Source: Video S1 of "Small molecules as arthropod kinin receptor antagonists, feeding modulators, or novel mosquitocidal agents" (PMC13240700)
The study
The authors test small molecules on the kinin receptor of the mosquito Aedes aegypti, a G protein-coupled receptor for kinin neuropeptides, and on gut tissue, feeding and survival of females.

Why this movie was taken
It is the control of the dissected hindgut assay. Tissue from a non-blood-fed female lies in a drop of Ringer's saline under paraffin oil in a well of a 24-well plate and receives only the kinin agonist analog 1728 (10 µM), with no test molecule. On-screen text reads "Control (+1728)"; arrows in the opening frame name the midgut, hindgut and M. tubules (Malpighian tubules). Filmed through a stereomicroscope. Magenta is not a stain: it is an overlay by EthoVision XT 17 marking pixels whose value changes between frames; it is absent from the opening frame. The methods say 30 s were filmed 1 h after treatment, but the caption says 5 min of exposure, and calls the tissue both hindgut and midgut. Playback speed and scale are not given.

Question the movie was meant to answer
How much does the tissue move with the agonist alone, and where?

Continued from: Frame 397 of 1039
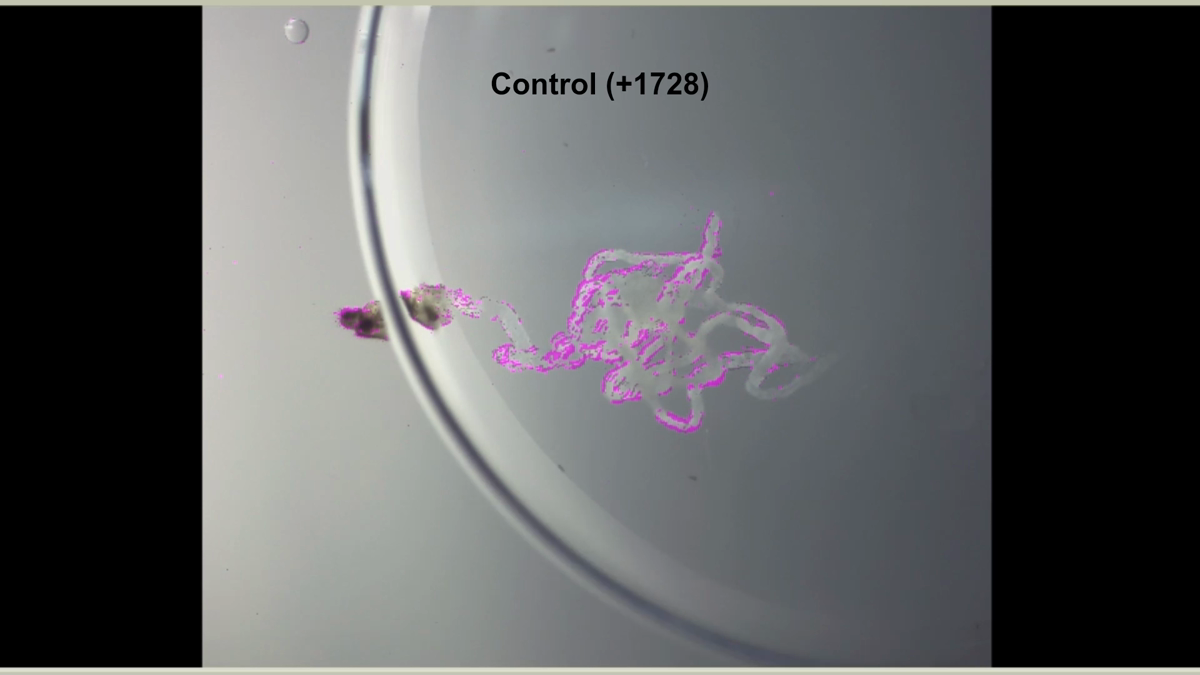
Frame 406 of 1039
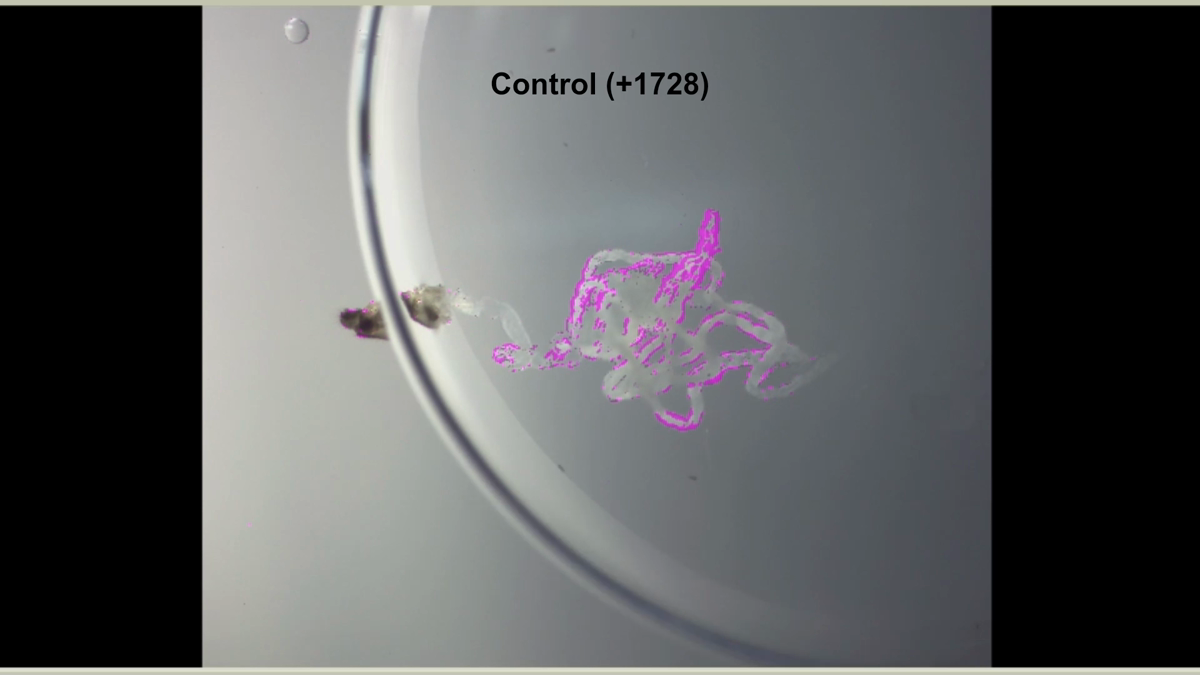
The third bout continues, but its focus has moved from the hindgut and junction to the upright tubule end and the loops beyond the midgut. The hindgut stretch next to the cuticle has lost nearly all its overlay, and the junction and the lobe beneath it are more thinly marked. The upright end is now densely marked along its length and has shifted very slightly toward the cuticle and outward, while the hindgut bend keeps its place and some marks.

Gut muscle probably still shortens or recoils near the midgut, swinging the free tubule end, which would lag and move more because nothing anchors it. Its dense marking therefore need not mean it generates force. The sequence could look like contraction spreading forward along the gut, but no narrowing travels with it, so delayed passive motion or drift in the saline fits equally well. The rear hindgut falling quiet while the tubules still move weakens a sustained pull on the cuticle.

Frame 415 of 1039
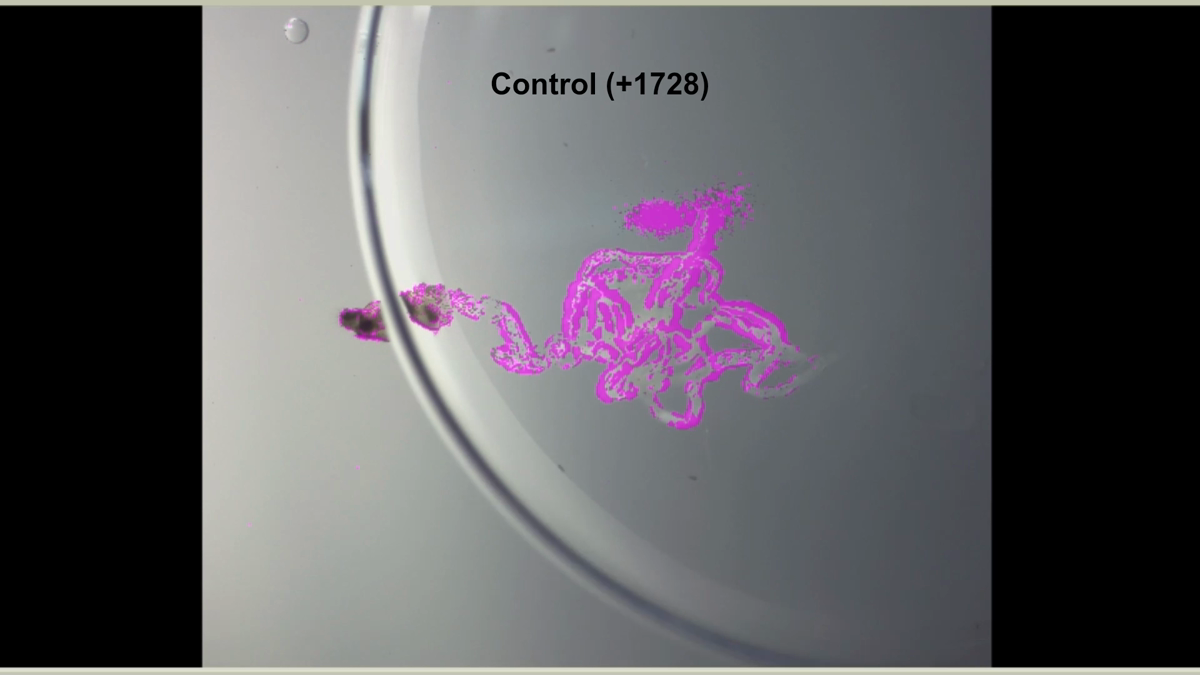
The third bout surges again instead of fading, and the rear hindgut rejoins it, so the quiet I noted there was a lull, not the end of its activity or part of a single forward-moving contraction. In the next fresh image, the motion overlay returns along the hindgut next to the cuticle and thickens over the junction, midgut, lobe and most tubules. The midgut and lobe edge toward the cuticle, and the lower wall of the hindgut bend begins to bow outward. Visceral muscle probably shortened afresh, perhaps on a second calcium rise, drawing the tubules along passively, but no narrowing is visible to confirm this.

The saline beside the upright tubule tip is flagged again, this time because it is dimming back toward its resting brightness. The liquid surface is therefore settling just as the gut surges; its release could help move the loose organs, or an outside jolt could move both. The motionless well rim and nearly unmarked droplet argue only against camera shake. The overlay's area therefore exaggerates how much tissue is contracting, and kinin receptor drive remains unproven.

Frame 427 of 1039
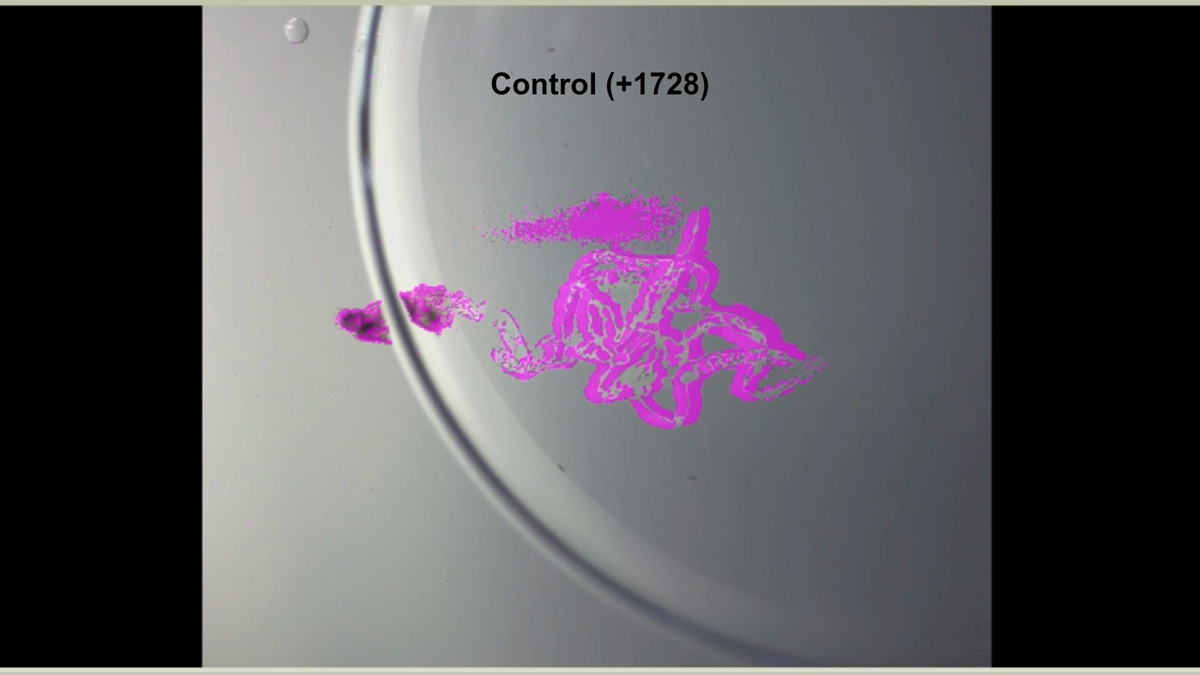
The midgut and tubules are drawn toward the cuticle almost as one body, in the clearest displacement so far, most of a tubule's width. The upright tubule end, the junction-side loops, the lobe and the lower loop all shift that way, so the gap between hindgut bend and junction shortens. The hindgut folds rather than simply shortening in line: its bend bows sideways by about half a tubule width and the limb behind it slides toward the bend. Contraction of the front hindgut or junction probably hauls the midgut and passive tubules along, but a slack hindgut pushed from the midgut side would also bow. The overlay has broadened into bands along the tissue edges, as larger displacement would produce.

The cuticle is marked more densely and shifts slightly in the direction the bend is bowing, while the well rim stays still. A slack tube being pushed would not draw its far attachment after it, so this favours tension in the hindgut.

The saline patch extends toward the cuticle because that liquid is dimming back to rest, so liquid flow or surface recovery could still be carrying the loose organs. Without visible narrowing, neither active shortening nor a kinin receptor trigger is established.

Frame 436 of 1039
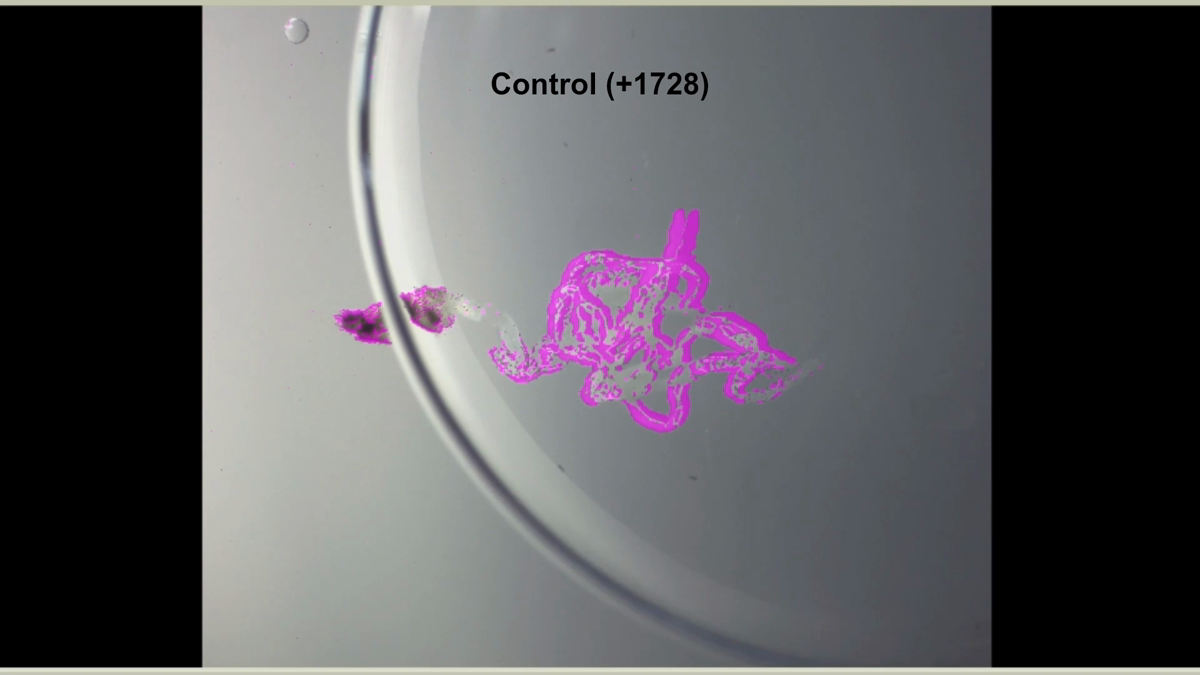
The midgut and tubules keep moving toward the cuticle, but the movement seems to be slowing. The upright tubule end and the loops farthest from the hindgut shift most, the lobe and lower loop less, and the junction hardly at all, so they no longer move almost as one body. Gut muscle probably shortened earlier and is now holding or easing, while the unanchored tubules swing on passively. The thinner overlay bands over the midgut and lobe fit smaller changes between images. The forked marking on the upright end probably combines its old and new edges rather than showing two tubules.

The saline has returned to its resting brightness while the tissue still moves, so a persistent optical disturbance cannot explain the displacement, although residual liquid flow could. The hindgut limb between bend and cuticle is now nearly unmarked, yet it remains slid toward the bend, which stays bowed sideways, and the cuticle is still drawn slightly after them. That looks like a held posture rather than rest, as sustained shortening would give, though no narrowing shows. A pull from the front hindgut or junction remains plausible, but its kinin receptor trigger is unproven.

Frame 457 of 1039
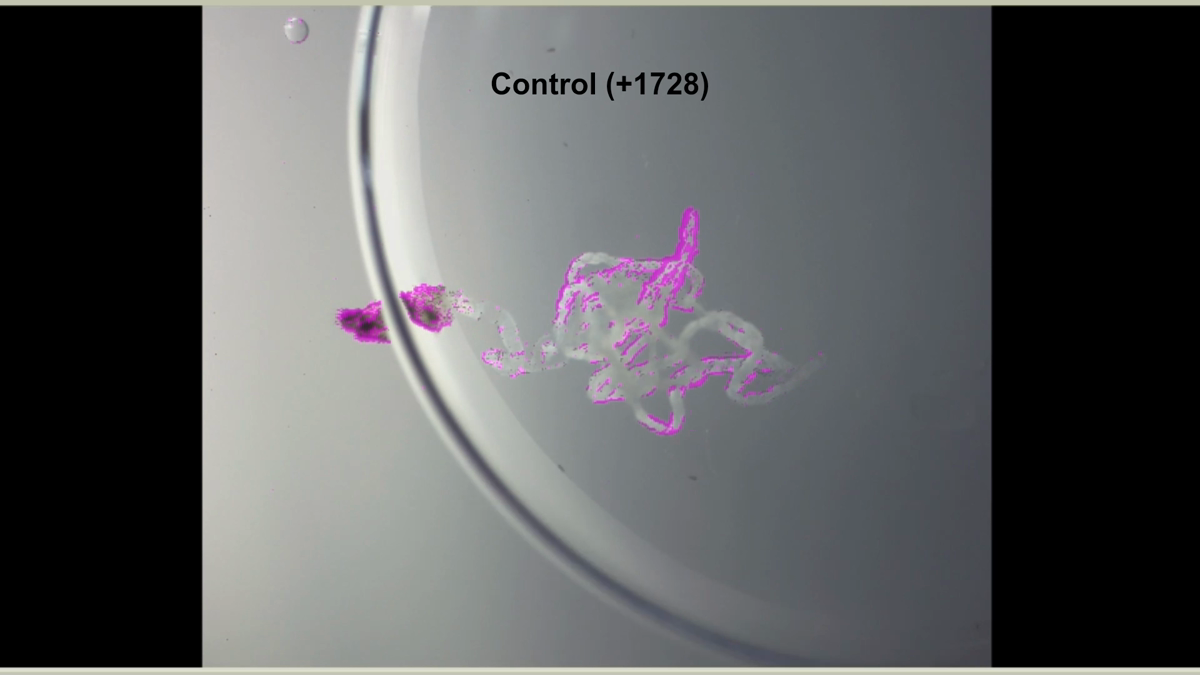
The hindgut probably relaxes and lengthens here, ending the strongest pull of the third bout. By frame 447 the hindgut bend springs toward the cuticle by about half a tubule width, and by frame 457 its sideways bow has largely gone, while the upright tubule end, midgut and lobe have swung partly back the other way, widening the gap between bend and junction. Drift or liquid flow alone would tend to carry everything in one direction, so this separation supports a length change in that stretch. The recoil is incomplete: the midgut and tubules give back only about a quarter of their shift.

The rear hindgut is marked again at frame 447, as its limb returns with the bend. The overlay then thins sharply, remaining mainly on the upright end and nearby loops, as expected if unanchored tubules settle last. Falling muscle calcium would explain the relaxation, but neither calcium nor kinin receptor activity is visible. The cuticle, which had been drawn toward the bowed bend, moves back by frame 457, so its marks here include the release of a pull.

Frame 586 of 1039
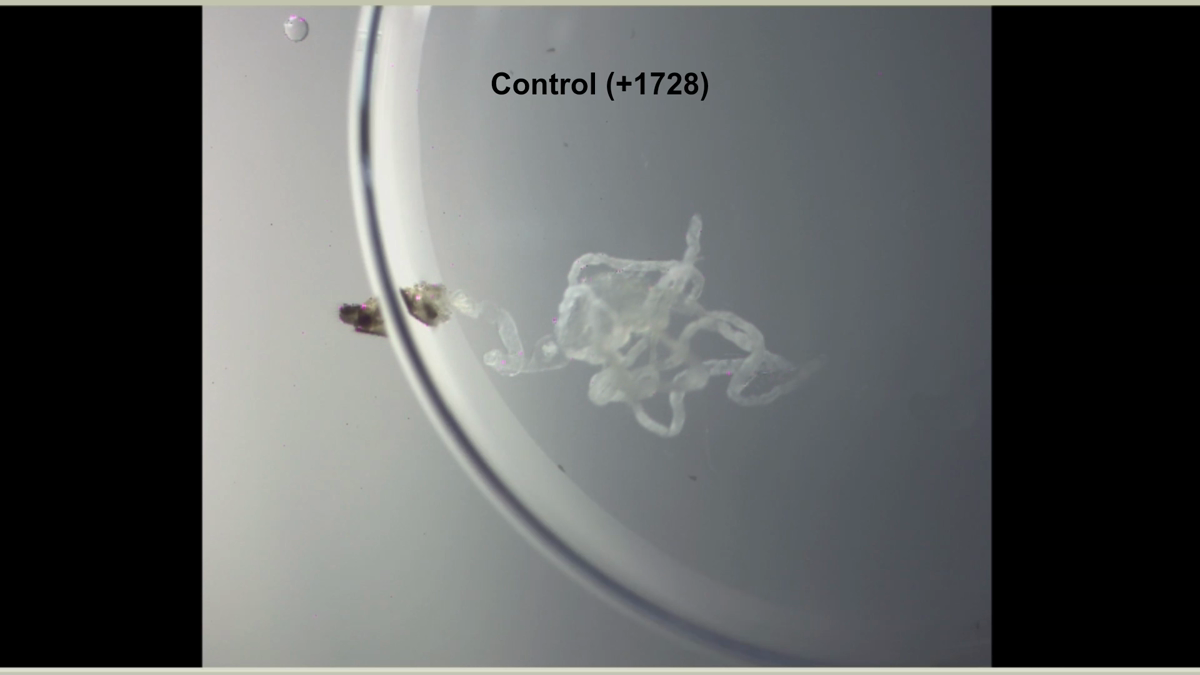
The gut muscle falls quiet after the third bout, but the organs do not go back to where they were. The motion overlay is almost gone from gut and tubules by frame 479, and only stray specks flicker there through frame 586. At rest, the midgut and tubules now lie about one tubule width nearer the cuticle, while the hindgut bend has moved only about half that, so the stretch between bend and junction sits shorter. Lasting tone in the front hindgut would do this; so would organs that slid and stuck in a new place.

The quiet lasts over 100 frames, longer than the pauses between earlier bouts, so the even pacing of the first three onsets has broken. A longer recovery after the longest, strongest bout would fit muscle restoring its calcium stores or excitability. Declining kinin receptor responsiveness under continuous agonist is another possibility, as is chance spacing of spontaneous activity. The stillness shows that the agonist's presence does not guarantee constant movement.

The cuticle stays flagged long after the organs settle because it keeps creeping along the well rim, ever more slowly. Its marks therefore report a real but passive movement, not continuing contraction.

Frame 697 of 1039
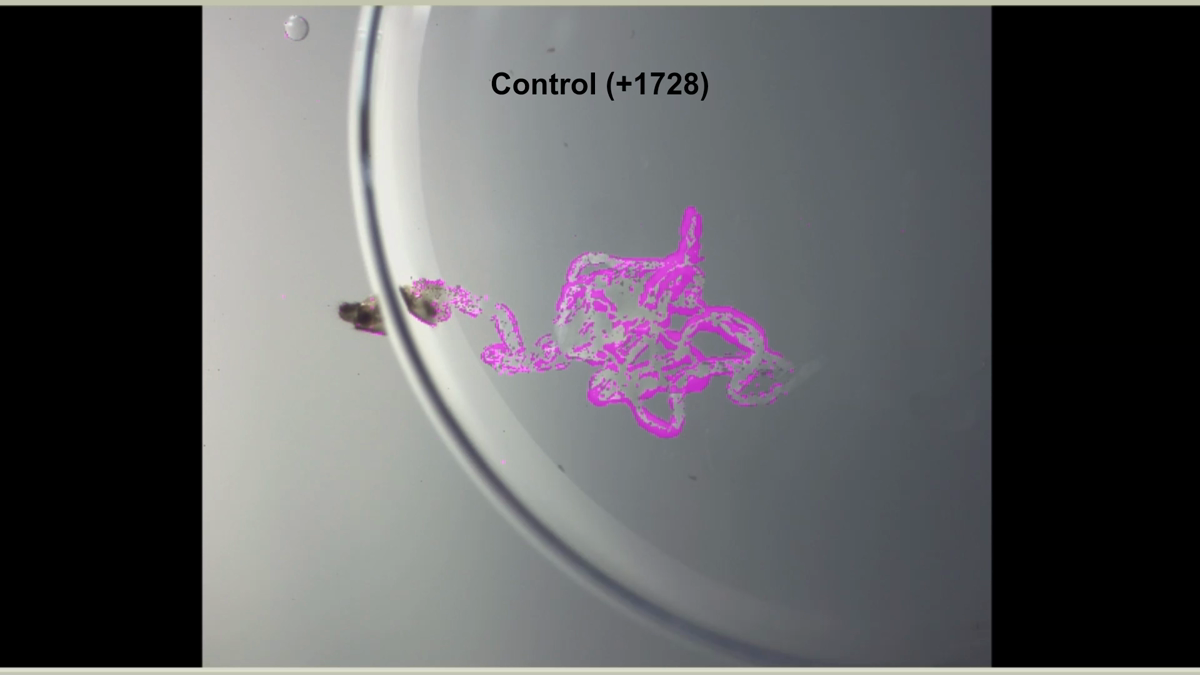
The gut leaves its long rest and moves in two bouts with only a short pause between them, so its muscle can still work after prolonged quiet. It lies still through frame 623. From frame 635 the motion overlay lines the hindgut, midgut and upright tubule. Around frame 650 it clears from most of the midgut, lobe and lower loop although the upright end and midgut stay displaced toward the cuticle; it returns at 655 as they swing back, and has nearly cleared by frame 679. Two surges thus make one event: a pull, a short hold and a release, as a single contraction and relaxation would give. By frame 697 a stronger movement brings broad bands that also reach the far tubule loops, which were sparsely marked before.

The upright tubule end has shifted slightly toward the cuticle and outward while the hindgut bend stays put. Front hindgut or junction muscle probably shortens again, dragging the passive tubules.

This return weakens my suggestion of declining receptor responsiveness, and the short pause shows that a long recovery is not always needed. The saline keeps its resting brightness through both movements, making surface disturbance a less likely general cause. Spontaneous pacing remains possible, and no narrowing is visible.

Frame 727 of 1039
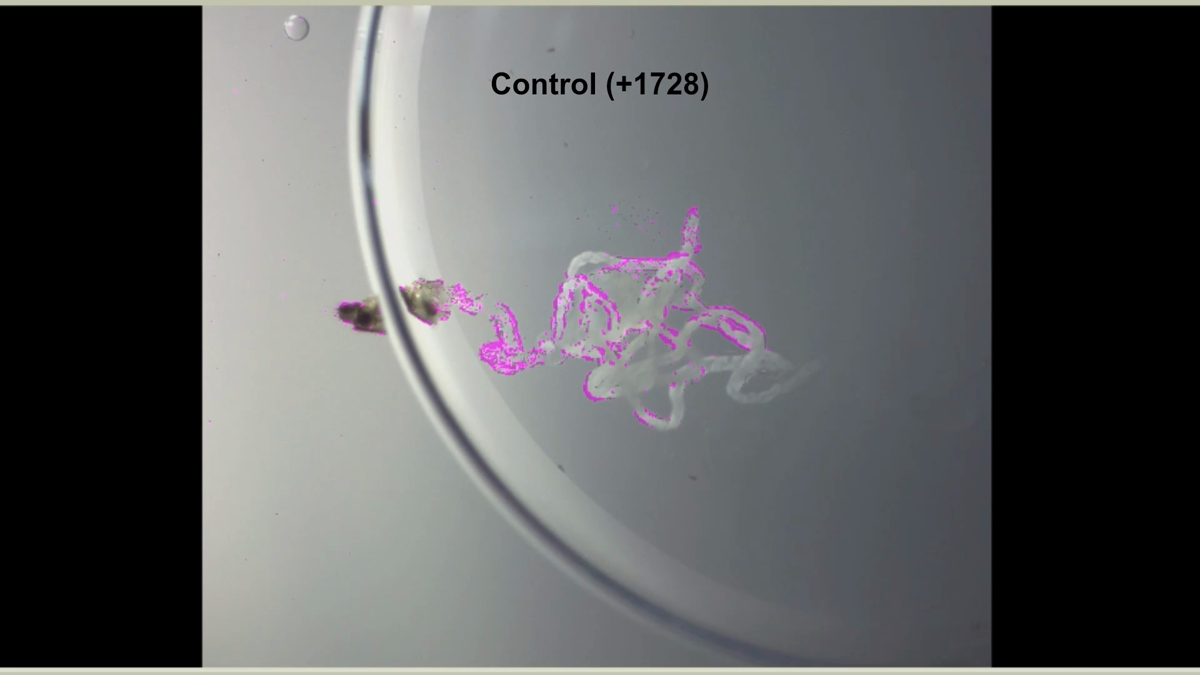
The hindgut now stands out as a probable site of active contraction, while much of the rest of the gut quiets. The strong movement thins by frame 707, clearing most of the far loops and much of the hindgut nearest the cuticle. A weaker one follows by frame 717, with the overlay returning along the hindgut and over the midgut and tubules. By frame 727 it has thinned on the lobe and lower loop, stays light on the upright tubule and is densest at the hindgut bend. Passively swinging tubules should settle last, so persistent motion at the bend fits hindgut muscle working locally, as kinin receptor drive could produce.

The bend edges very slightly toward the cuticle while the upright end keeps its place, which a uniform drift would not produce. This makes my emphasis on front hindgut or junction muscle too narrow. No narrowing is visible, so tugging from a neighbouring stretch remains possible. The saline beside the upright tubule brightens again after this movement began, and most of the midgut mass sits slightly displaced outward, as in the third bout. The liquid surface therefore did not trigger it but may be adding to the tissue's movement.

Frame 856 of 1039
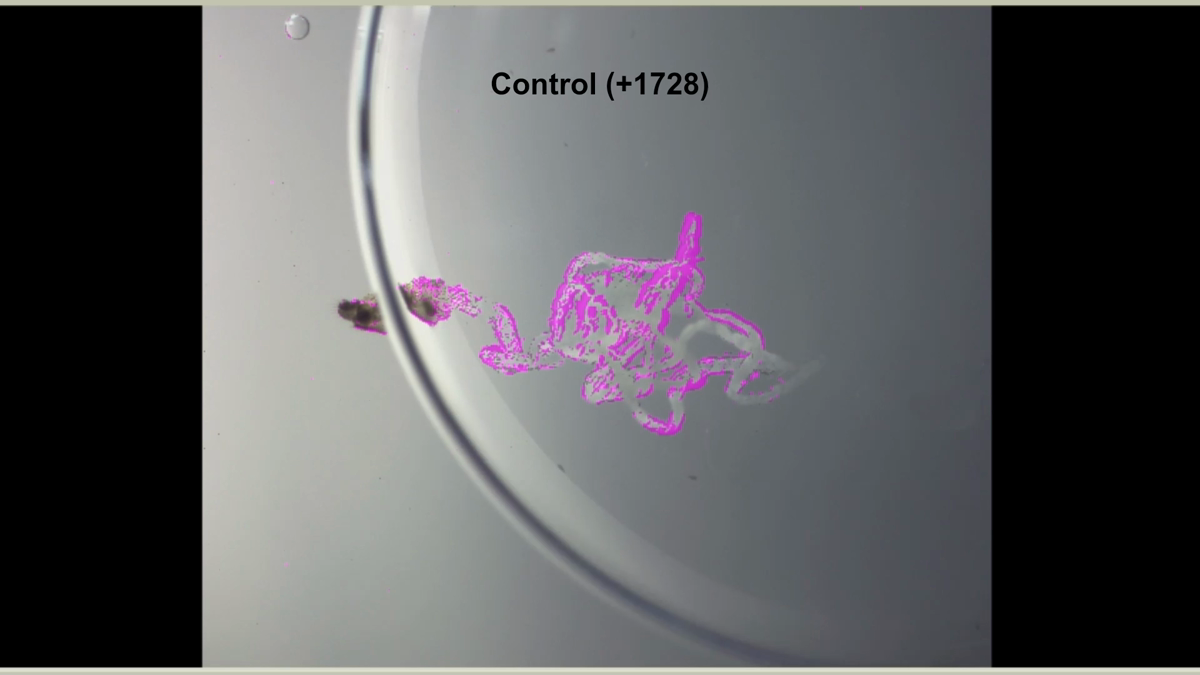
The gut finishes its paired bouts, rests, then fires another strong one. By frame 749 the motion overlay has thinned at the hindgut bend and largely cleared from the stretch beside the cuticle, while the lobe, lower loop and other tubules are still edged. The bend's activity was therefore brief, and I gave too much weight to it as persistent local work. A short hindgut contraction with the tubules settling passively afterward would fit, though a pull from elsewhere would too.

Only scattered specks remain at frame 770, and the organs nearly hold still through frame 835. They rest in a new posture again: the junction and lobe lie about a fifth of a tubule width nearer the cuticle than before the strong bout, while the upright tubule has returned. By frame 856 dense overlay covers hindgut, midgut, lobe and upright tubule, with the farthest loops less marked. The saline keeps its resting brightness and the outside droplet is almost unmarked, so surface disturbance is an unlikely cause. Visceral muscle probably contracted again, perhaps on a fresh calcium rise, but simultaneous marking hides which organ led. No narrowing or large displacement is visible, and spontaneous pacing could still explain this return without kinin receptor drive.

